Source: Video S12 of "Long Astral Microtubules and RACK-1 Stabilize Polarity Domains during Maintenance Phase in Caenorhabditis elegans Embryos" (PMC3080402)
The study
The authors film one-cell Caenorhabditis elegans embryos to ask whether microtubules, particularly astral microtubules, play a part in the maintenance phase of anterior-posterior polarity, after the cortical PAR domains have been established. They compare untreated embryos with embryos depleted of different proteins by feeding RNAi.

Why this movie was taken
It is one of that RNAi series, here dnc-2(RNAi). DNC-2 is the p50/dynamitin subunit of the dynactin complex. The embryo expresses mCherry-PAR-6 (red; a member of the anterior PAR complex), GFP-PAR-2 (green; the posterior PAR protein) and GFP-TBB-2 (green; tubulin, marking microtubules). PAR-2 and tubulin share the green channel, so they can be told apart only by position and shape. Single panel, one mid-focal plane, spinning disk confocal, live. Anterior is left, posterior right. Frames are 20 s apart; 105 frames, about 35 min if none are missing. Recording of this strain starts around pseudocleavage. No clock or scale bar is visible in the frames supplied.

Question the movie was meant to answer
Where are the PAR-6 and PAR-2 domains and their boundaries over time in a dnc-2(RNAi) embryo, and how do the centrosomes and microtubules behave?

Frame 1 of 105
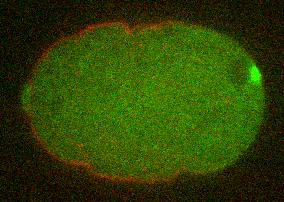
This is a one-cell *C. elegans* embryo, in which two groups of PAR proteins divide the cortex. The sperm centrosome marks the posterior. In wild type, actomyosin flow carries the PAR-6/PAR-3/PKC-3 complex anteriorly while PAR-2 loads onto the cleared cortex, aided by microtubules. Mutual exclusion then maintains the boundary. Dynactin, dynein's partner, is needed for centrosome separation, pronuclear migration and spindle assembly. Depleting its DNC-2 subunit therefore tests whether the PAR domains hold when centrosomes and astral microtubules are misplaced or poorly organised.

The embryo is still establishing polarity. PAR-6 lines the anterior cortex and fades a little past mid-length on both sides, so the posterior has already been cleared. Notches and folds in the PAR-6-bearing cortex show that actomyosin is contracting, consistent with early pseudocleavage. A single compact tubulin focus, probably the sperm centrosomes not yet resolved as two, sits against the posterior cortex beside a faint dark area that is probably the male pronucleus. PAR-2 may contribute to this signal, but no distinct PAR-2 rim stands out yet from the cytoplasmic haze. The weak green cap at the anterior tip, outside the PAR-6 line, is probably a polar body.

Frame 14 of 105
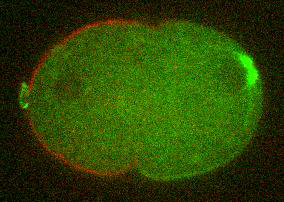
The embryo has finished most of its polarity establishment. Over about 4 min the PAR-6 domain retreated from roughly 60-65% of embryo length to about mid-length, and the scattered anterior folds gave way to one pseudocleavage furrow near its edge. This fits anterior-directed actomyosin flow, so losing DNC-2 has not visibly blocked cortical clearing. PAR-2 now shows as a faint posterior rim, clearest on the lower side, where it starts just behind the furrow as PAR-6 ends.

The microtubule organisation looks less normal. The male pronucleus has become larger and clearer, but it stays at the posterior. Its tubulin focus has stretched into an arc wedged between pronucleus and cortex, with a thin strand trailing along the posterior periphery. Two lobes appear briefly, but two well-separated asters do not. Weak dynein–dynactin pulling along the nuclear envelope could explain this, though separation may only be starting. A dark anterior area is probably the female pronucleus, still far away.

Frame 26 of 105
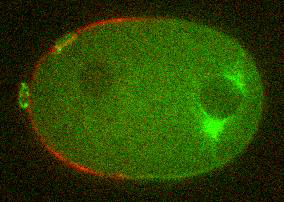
The embryo has separated its centrosomes and entered early polarity maintenance. Between the two tubulin foci, which first resolve clearly about 40 s into this interval, the gap widens; after they briefly leave the focal plane, asters reappear on roughly opposite sides of the male pronucleus. This corrects my earlier suspicion: separation was only starting, so dynein–dynactin function is probably reduced rather than absent.

Pronuclear migration looks more impaired. Both pronuclei have grown, and the male one has come off the posterior cortex, but it has moved little. The female pronucleus has drifted slightly inward, leaving them about half an embryo length apart although the pseudocleavage furrow has relaxed. In wild type they usually meet around this stage, so weak dynein transport along microtubules is a likely cause.

The PAR domains hold despite this. PAR-6 still ends near mid-length, slightly farther anterior on the lower side, where the PAR-2 rim begins. PAR-2 remains faint on the opposite side.

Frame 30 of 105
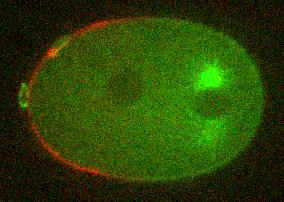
The embryo has started to bring its pronuclei together. The female pronucleus advances steadily toward the asters, covering about 13% of embryo length in 80 s, while the male one shifts only slightly anteriorly, so their separation falls from just over half to between a third and two-fifths of embryo length. Migration therefore looks delayed rather than blocked, which softens my earlier reading. Residual dynein–dynactin pulling along astral microtubules is the likely cause, since DNC-2 depletion seems partial.

The centrosomes are fully separated and sit on opposite sides of the male pronucleus, across the long axis. Both nucleate large, compact asters, and microtubules briefly outline the pronuclear envelope. The lower aster then fades, probably because the centrosome pair tilts out of the focal plane rather than because its microtubules disassemble.

PAR-6 stays anterior, its lower edge still slightly farther forward, and faint PAR-2 follows the posterior cortex. Neither boundary visibly tracks the asters.

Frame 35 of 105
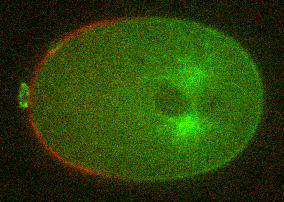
The embryo has brought its pronuclei together in the posterior half. The female pronucleus speeds up, crossing roughly 17% of embryo length in the first 40 s, about as far as it travelled in the previous 80 s or more, then slows abruptly once it reaches the asters at around 60% of embryo length. This burst probably marks its capture by astral microtubules, with envelope-bound dynein pulling it toward their minus ends. Enough dynein–dynactin activity therefore seems to remain for capture and transport, so the defect is mainly delay.

The asters shift anteriorly by about a tenth of embryo length and now flank the junction between the pronuclei, still across the long axis. Tubulin also lies between the two envelopes. The lower aster regains strength as the upper one weakens, supporting tilt through the focal plane over disassembly. The male pronucleus becomes hard to see, probably for the same reason.

PAR-6 remains anterior and PAR-2 follows the posterior rim; neither domain clearly shifts as the asters move.

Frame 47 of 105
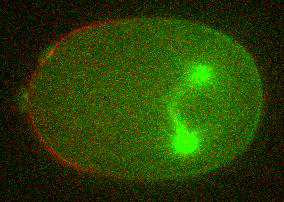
The embryo has entered mitosis and is building a spindle in the wrong place. Over about 4 min both asters become denser and more compact, as expected when maturing centrosomes raise their microtubule nucleation. The female pronucleus's dark outline fades by midway, probably because its envelope became permeable and let tubulin in, though it may have left the focal plane. A curved microtubule band then links the poles, bowing anteriorly around a faint dark region that may be remaining male pronucleus. Its sudden appearance partly reflects a focus change, since the polar body blurs as the upper aster sharpens.

The poles spread from about a fifth to nearly a third of embryo length, but remain at 65-75% and still lie across the long axis. In wild type, dynein–dynactin centres the complex and rotates it onto that axis before spindle assembly; here, both steps have apparently failed so far.

PAR-6 looks dimmer but keeps its boundaries, and PAR-2 remains posterior, so the domains hold despite the misplaced spindle.

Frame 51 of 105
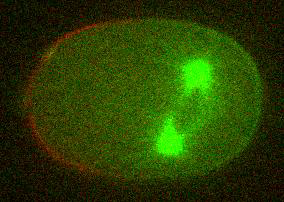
The embryo is turning the microtubules around its pronuclear remnant into a spindle. At first the dark area between the asters is rounded and mostly bordered by tubulin on its anterior side. About a minute later it is a narrow ellipse with microtubule bands on both sides, and tubulin haze then partly fills it. Each pole now has prongs pointing inward, probably microtubules growing toward the unlabelled chromosomes. This sequence fits a pronucleus losing its envelope in prometaphase, supporting my earlier reading of the dark area.

The poles stay about 30% of embryo length apart, so the spindle is not elongating. The lower pole drifts anteriorly, from about 67% to 60% of embryo length, fastest in the last 20 s, while the upper one barely moves. The spindle axis therefore tilts slightly, from roughly 13° to 22° off transverse; this could be delayed rotation beginning, or just rocking.

PAR-6 and PAR-2 show no clear shift, even though the spindle remains posterior and mostly transverse.

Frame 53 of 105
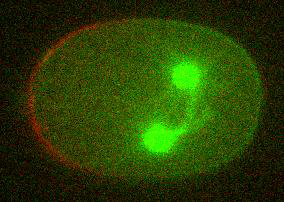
The embryo is moving its spindle toward the cell centre without turning it. Over 40 s both poles advance steadily by about 5% of embryo length, from roughly 72% to 68% and from 60% to 56%. The tilt changes by only a couple of degrees, so the delayed rotation I suggested earlier gains little support. Astral microtubules probably drive this late centring, through residual dynein–dynactin pulling, pushing against the cortex, or both.

The spindle itself is poorly formed. Its clearest microtubule bundle now bows posteriorly between the poles, while the anterior band has faded. Chromosomes may be lagging behind the advancing poles and bending the bundle, though a tilted spindle seen in one plane could look similar. Pole separation stays near 30% of embryo length, so there is no sign of anaphase elongation.

PAR-6 is somewhat brighter and more continuous around the anterior cortex, possibly from refocusing, but its edges and the PAR-2 rim do not follow the spindle.

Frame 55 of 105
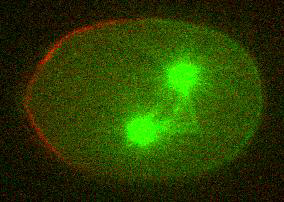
The embryo is now turning its spindle toward the long axis as well as centring it, and its PAR-6 domain begins to turn the same way, so I was too quick to discount delayed rotation. Over 40 s the lower pole advances from about 56% to 49% of embryo length and moves inward from the lateral cortex, while the upper pole shifts only 1-2%. The axis tilts from about 24° to 37° off transverse. PAR-6 retreats along the lower anterior cortex, from about 22% to 14% of embryo length, as it brightens along the upper anterior cortex. Loss on one side with gain on the other is not what a focus change alone would give. The cell or its cortex may be turning with the spindle; a net astral force on one pole, perhaps from residual dynein-dynactin, could also act.

Pole separation stays near 27-30%, so this is not anaphase elongation. The bowed microtubule bundle opens into two prongs that meet at an angle behind the pole-to-pole line, then fan into haze. Chromosomes probably lie there, poorly aligned, though tilt could contribute. PAR-2 stays on the posterior cortex, opposite PAR-6.

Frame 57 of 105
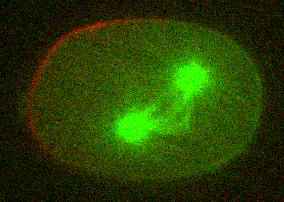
The embryo is rotating its spindle faster, past the halfway point and toward the long axis, and the PAR-6 domain is moving round the cortex with it. The tilt changes little at first, then rises from about 40° to 50° off transverse in the last 20 s. The poles now move in opposite directions: the lower one advances by several percent of embryo length while the upper one retreats from about 66% to 70%. The midpoint stays near 58%, so centring has paused and turning dominates.

On the lower side the PAR-6 edge retreats from about 14% of embryo length almost to the anterior tip, while on the upper side it extends from about 43% to 48%. Because spindle and cortex turn together, whole-cell or cortical turning is as plausible as residual dynein–dynactin pulling on the asters alone. In other zygotes with tilted spindles, cortical flow follows the spindle axis [PMC6803361], so the asters might also be driving the cortex.

Pole separation grows from about 27% to 29%. Early elongation is possible, but a tilted spindle swinging into the focal plane would look the same. Microtubule prongs from the two poles still meet at a corner on the posterior side, so the spindle remains bent, probably around misaligned chromosomes. PAR-2 remains posterior.

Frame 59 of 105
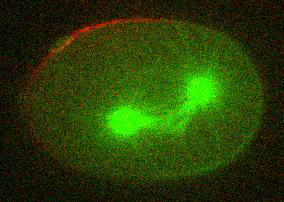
The embryo has swung its spindle most of the way onto the long axis, and its PAR-6 domain keeps turning in the same direction. The tilt rises from about 50° to 68° off transverse as one pole advances to about 41-44% of embryo length and the other retreats to 73-74%. Their midpoint barely moves, so this is rotation rather than centring. Pole separation edges up to about 32-35%; anaphase is not evident, and the microtubule bundles still meet at a bend, probably around chromosomes.

PAR-6 is now almost gone from the lower anterior cortex and weakens at the tip, while its upper edge reaches 55-60% of embryo length. PAR-2 moves in the matching sense: its brighter lower stretch now lies at about three-quarters of embryo length, well forward of the posterior pole. Both domains have therefore shifted round the embryo together while remaining opposed, which fits turning of the cortex or whole cell better than failure of mutual exclusion or a focus change. The asters could be driving it, or simply be carried along. A probable polar body now indents the upper anterior cortex.

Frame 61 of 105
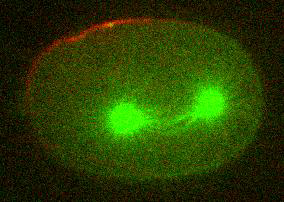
The embryo has nearly aligned its spindle with the long axis, while its cortical domains have almost stopped turning. The tilt rises from about 69° to 80° off transverse. The anterior pole stays near 42% of embryo length while the posterior pole moves back from 74% to about 77% and toward the midline. Pole separation edges up from about 32-34% to 34-37%. Spindle bundles thin and straighten, leaving strands around a dark gap that may hold chromosomes. Early anaphase is possible, but tilt into the focal plane could still account for this.

The PAR-6 domain remains skewed: it runs from the anterior tip along the upper cortex, fading at about 60-70%, and is largely missing below. Its centre moves only a few degrees further as the spindle turns about 12°, so the two are not rigidly coupled. The probable polar body shifts a little the same way, from about 17% to 21% of embryo length, and its dent stays there in the last 20 s; a bright speck farther along the upper cortex is a separate structure. Shared turning favours cortical or whole-cell movement as much as residual dynein–dynactin. PAR-2 remains faint on the posterior and lower cortex.

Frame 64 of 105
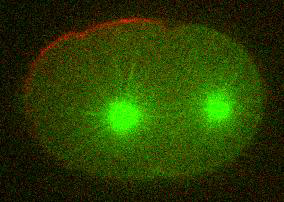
The embryo has probably exited metaphase and is beginning to prepare for cytokinesis. The bent microtubule strands between the poles fade within 20 s and are gone from this plane by 40 s, while pole separation rises only from about 37% to 40% of embryo length. This fits anaphase spindle breakdown with weak elongation, although a spindle body lying out of focus could also look empty. Fine astral microtubules now reach farther from the anterior aster as the bright pole centres, especially the posterior one, shrink. That is typical of late mitosis, when centrosomal nucleation falls and astral microtubules lengthen. Rotation is nearly finished, at about 86° off transverse.

The PAR-6 edge on the upper side sharpens and pulls back to about 59%, ending at a new shallow indentation near the spindle midpoint. This may be the start of a furrow drawing cortex toward it. PAR-6 stays skewed to that side, with only faint signal on the lower anterior cortex, so the asymmetry persists despite spindle alignment. PAR-2 remains weak posteriorly.

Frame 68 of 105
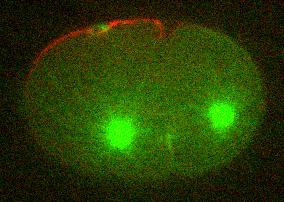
The embryo has begun cytokinesis, which confirms the earlier indentation as a furrow and fits anaphase exit. The furrow closes lopsidedly. On the lower side a spot in the tubulin/PAR-2 channel at a cortical notch becomes a streak that advances over 60 s to roughly a quarter of the cell's width, nearly reaching the pole-to-pole line; the upper fold reaches only about a tenth. Because the streak starts at the cortex and stays joined to the notch, it is probably the ingressing membrane fold; its brighter leading tip could be PAR-2 on membrane, midzone microtubules swept up by the fold, or both. Uneven furrowing is known in wild-type zygotes, but here both poles, especially the anterior one, also shift toward the deeper side. Off-centre spindle cues or pushing by the furrow could explain this. Pole separation rises only to about 42-43% of embryo length.

On the upper side, PAR-6 bends into the fold and stops there, while the probable polar body slides toward it by about a tenth of embryo length, consistent with furrow-directed cortical flow. PAR-6 remains scarce on the lower anterior cortex, so the furrow, at about 60% of length, meets the PAR-6 boundary on one side only.

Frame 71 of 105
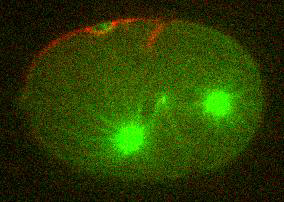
The embryo is continuing cytokinesis, with the lower furrow crossing the cell and apparently sweeping up the spindle midzone. A compact spot between the poles travels from the lower part of the cell to about mid-width over 60 s, crossing the pole-to-pole line. A faint line trails from it back toward the lower cortex, so it probably marks the leading edge of the lower fold; its compactness and brightness, and the strand now joining it to the anterior centrosome, suggest that midzone microtubules have gathered there.

The upper furrow deepens from about 10% to 16% of cell width and leans anteriorly, with PAR-6 lining it to its tip. The probable polar body has almost stopped sliding, so cortical flow there has probably slowed.

The poles draw together, from about 42% to 39% of embryo length, and their axis tilts back to about 69° off transverse. The advancing fold bending the midzone could do this. Astral fibres from the anterior centrosome sharpen. PAR-6 stays skewed; PAR-2 remains faint posteriorly.

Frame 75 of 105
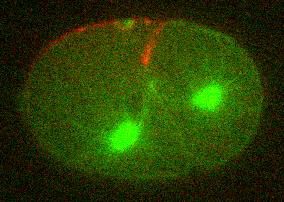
The embryo is continuing cytokinesis, now mainly by deepening its upper furrow. After about 20 s with little progress, this furrow deepens steadily from about 16% to 28% of cell width, while on the lower side only a faint line running from mid-cell toward the cortex remains, probably membrane of the fold that has already crossed. The probable polar body resumes sliding, moving about 10% of embryo length toward the furrow, mostly in the last 40 s. I was therefore premature in suggesting that cortical flow had slowed. Membrane and cortex are probably being drawn into the fold, carrying PAR-6, which lines it to its tip.

Microtubules between the poles form a bent bridge, with its dimming apex shifting toward the furrow tip, as if the lower fold had pushed the midzone up. Both centrosomes lose their round shape and elongate, consistent with telophase, when astral forces stretch and disperse pericentriolar material. The poles first close further, to about 35% of embryo length, then part again to about 38%, so net elongation resumes only now.

PAR-6 stays skewed to the upper anterior cortex and ends at the furrow, while PAR-2 remains faint posteriorly.

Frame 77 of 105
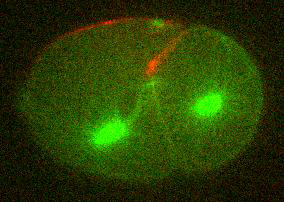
The embryo keeps closing its division plane from the upper side while the dividing cell, or at least its cortex, turns. The furrow mouth moves posteriorly from about 58% to 68% of embryo length, while its tip stays near 52% and deepens from about 29% to 36% of cell width. The probable polar body slides about 12% the same way, mostly in the last 20 s. Simple drawing of cortex into a fixed furrow, which I favoured earlier, therefore cannot explain all its movement.

The pole axis turns in the same direction, from about 65° to 74° off transverse, further supporting a shared rotation. Pole separation also grows from about 38% to 42% as the anterior centrosome retreats. The furrow tip now nearly touches the apex of the bent midzone bridge, from which a second faint strand runs down toward the lower cortex. The upper furrow thus seems to be meeting the lower fold where midzone microtubules have gathered, perhaps toward a midbody.

PAR-6 is lost from near the anterior tip but lines the furrow, and a faint PAR-2 rim becomes clearer on the upper posterior cortex. The domains remain opposed across the furrow, despite their tilt.

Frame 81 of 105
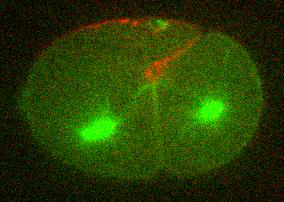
The embryo has nearly completed its cleavage plane, and the poles keep separating as the daughters take shape. From the upper furrow tip, a faint line now extends almost to a small notch in the lower cortex, near 59% of embryo length. It is probably furrow membrane carrying PAR-2, though a microtubule bundle could contribute. The midzone bridge arches over its upper end, as expected if the lower fold pushed the midzone up and bent it.

The upper furrow barely deepens, but its PAR-6-lined tip opens into a small loop, perhaps a pocket between daughter membranes. Its mouth slides from about 69% to 75% while the probable polar body stays nearly put, which weakens simple whole-cell turning. The poles spread from about 42% to 46-47%, and their axis reaches about 80° off transverse.

PAR-6 lines only the upper part of the division plane. A faint rim at the anterior tip and lower anterior cortex may be PAR-2, although a small bump at the tip lies where the first polar body sat earlier and may be part of it. If the rim is PAR-2, the anterior daughter may inherit both domains.

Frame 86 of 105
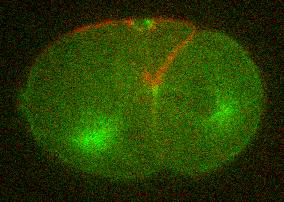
The embryo is leaving mitosis and its daughters are entering interphase. Both centrosomes lose tubulin and spread into diffuse haze, the posterior one first and most sharply, while the cytoplasm stays similarly bright, so bleaching is an unlikely cause. Falling mitotic kinase activity and astral pulling probably disperse the pericentriolar material; in wild type the posterior pericentriolar material also disassembles faster [PMC5829501]. Dark areas that exclude free tubulin open beside the posterior centrosome, one larger and at least one smaller toward the division plane. They are probably reforming nuclei, and having more than one would suggest that its chromosomes did not gather into a single mass. The poles reach about 54% of embryo length apart.

The curved midzone strand fades while the straight line below the furrow tip persists, supporting my reading of it as membrane between daughters, probably bearing PAR-2. The furrow mouth slips anteriorly from about 75% to 71% and the probable polar body moves back with it, so the earlier cortical turning has stopped and slightly reversed. The small loop opens into a hook, perhaps a remaining membrane pocket.

PAR-6 still lines only the upper division plane and upper anterior cortex. PAR-2 borders the posterior daughter, with a faint rim persisting at the anterior tip.

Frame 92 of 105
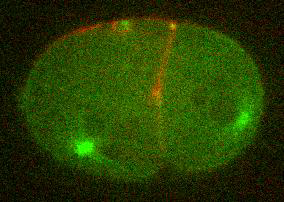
The embryo has divided, and each daughter has formed several nuclei instead of one. In the posterior daughter a larger dark, tubulin-excluding area is joined by two smaller ones, and at least two more appear between the anterior centrosome and the division plane, all growing over about 2 min. Chromosomes scattered on the bent spindle probably rebuilt envelopes in separate groups. Loss of kinetochore dynein does leave lagging chromatin, although dynactin p150 mutants with misoriented spindles can segregate normally [PMC5818066]; separate maternal and paternal sets are another possibility. Only dark areas are seen, as neither chromosomes nor envelopes are labelled.

Diffuse centrosomal tubulin gathers back into compact foci, the anterior one more strongly, over the last 40-60 s. Renewed nucleation or return to the focal plane could do this. Only one focus per daughter is resolved, so duplicated centrosomes may still be close together. The posterior one moves toward the posterior cortex, leaving the foci about 66% of embryo length apart.

The division plane straightens as its upper end returns from about 72% to 63%, and the probable polar body moves forward similarly, so the earlier cortical turning is reversing. The hook closes within a minute, while the lower cleft deepens. PAR-6 still lines mainly the plane's upper half, with faint signal below; a weak stretch has also appeared on the posterior daughter's upper cortex. PAR-2 remains weak.

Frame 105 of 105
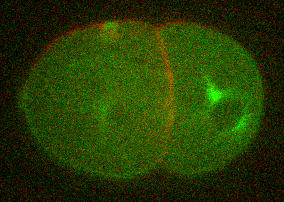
The posterior daughter has separated its duplicated centrosomes, preparing for its next division. From about halfway through the interval a second tubulin focus becomes distinct near the posterior cortex while the brighter one moves inward, leaving them about 16% of embryo length apart with a dark nuclear area between. The brighter focus has prongs and sits between two dark areas, so this daughter still has more than one nucleus. The anterior daughter does too: for about a minute two large dark areas flank its tubulin strand. Its centrosome then fades to a weak streak drifting centrally; it may have left the plane, so no lead by the anterior daughter can be read.

The division plane now bows into the posterior daughter, its upper end slipping from about 63% to 57%, and the probable polar body moves anteriorly, continuing the reversal. PAR-6 spreads from its mid-plane spot farther down the interface, as in the study's untreated embryo, where it lines the whole plane. A weak PAR-6 stretch stays on the posterior daughter's upper cortex. PAR-2 remains faint posteriorly, with traces at the anterior tip and lower anterior cortex. The opposed domains thus persisted but were partitioned imprecisely.

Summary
This embryo's cortex divides itself into opposing PAR domains, and its centrosomes, with dynein–dynactin, position the pronuclei and spindle. Clearing and folding of the PAR-6 cortex were already under way at 0 min, and by about 4 min PAR-6 had retreated to near mid-length, with faint PAR-2 behind it. DNC-2 depletion therefore did not visibly block establishment. Centrosomes separated by about 8 min. The pronuclei met at about 11 min, in the posterior half; the study's untreated embryo, filmed from a similar stage, also meets there but about 4 min sooner, then centres and rotates before building its spindle. Here a transverse, bent spindle formed posteriorly by 15–17 min. Residual dynactin is likely, because capture and movement still occurred. The spindle shifted anteriorly and turned onto the long axis at about 17–21 min, and both PAR domains turned the same way. Cytokinesis began by about 22 min, with the lower fold crossing first and bending the midzone, and the division plane was nearly complete at 27 min. Centrosomal tubulin dispersed at about 28 min, then partly re-formed, while several probable nuclei appeared in each daughter. By 35 min the posterior daughter had two separated tubulin foci.

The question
The movie answers it partly. The centrosome sequence is clear: late separation, posterior transverse assembly (frame 47), late rotation (frames 54–61) and telophase dispersal (frame 86). The domains stayed opposed and broadly stable through frame 53, despite the misplaced spindle. Between frames 54 and 60 the centre of the PAR-6 domain moved roughly 40–45° round the cortex: its upper edge extended to 55–60% of embryo length as the lower anterior cortex lost it, and PAR-2 advanced along the lower side. The spindle turned about 45° in the same frames. PAR-6 in the untreated embryo never tilted this far. It later lined one furrow (frame 75) and much of the daughter interface (frame 105); lining that whole interface is normal. Domains thus persisted, but their boundary axis shifted. PAR-2 was too faint to place precisely and shares tubulin's channel. One plane and one embryo per condition leave cause and typicality unresolved.

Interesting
1. PAR-6, PAR-2 and the spindle shifted in the same direction and by similar angles at about 18–20 min, with a probable polar body following less far at first; it later reversed. Cortical flow or cell turning within the eggshell could move the domains without any failure of mutual exclusion. Astral microtubules may drive it: in gpr-2(RNAi) zygotes with tilted spindles, cortical flow follows the spindle axis [PMC6803361]. I am fairly confident of the shared direction, but not of rigid coupling. Volumetric imaging of cortical myosin and yolk granules would separate the two, and acute microtubule depolymerisation would test dependence on the spindle.

2. The spindle was bent, and from about 29 min two or three dark, tubulin-excluding areas formed in each daughter. Missegregation, or separate maternal and paternal chromosome sets, may have produced extra nuclei. I am fairly confident that there are several areas per daughter, but not of the cause, since chromosomes are unlabelled; histone and nuclear-envelope markers would test this.

3. The furrow met the PAR-6 edge on one side only, and PAR-6 later appeared on a short stretch of the posterior daughter's outer cortex. Spindle cues may place the furrow independently of PAR boundaries, giving mixed inheritance. I am moderately sure of the mismatch and unsure of inheritance. Separately coloured PAR-2 and tubulin, z-stacks and tracking of daughter fates would test this.

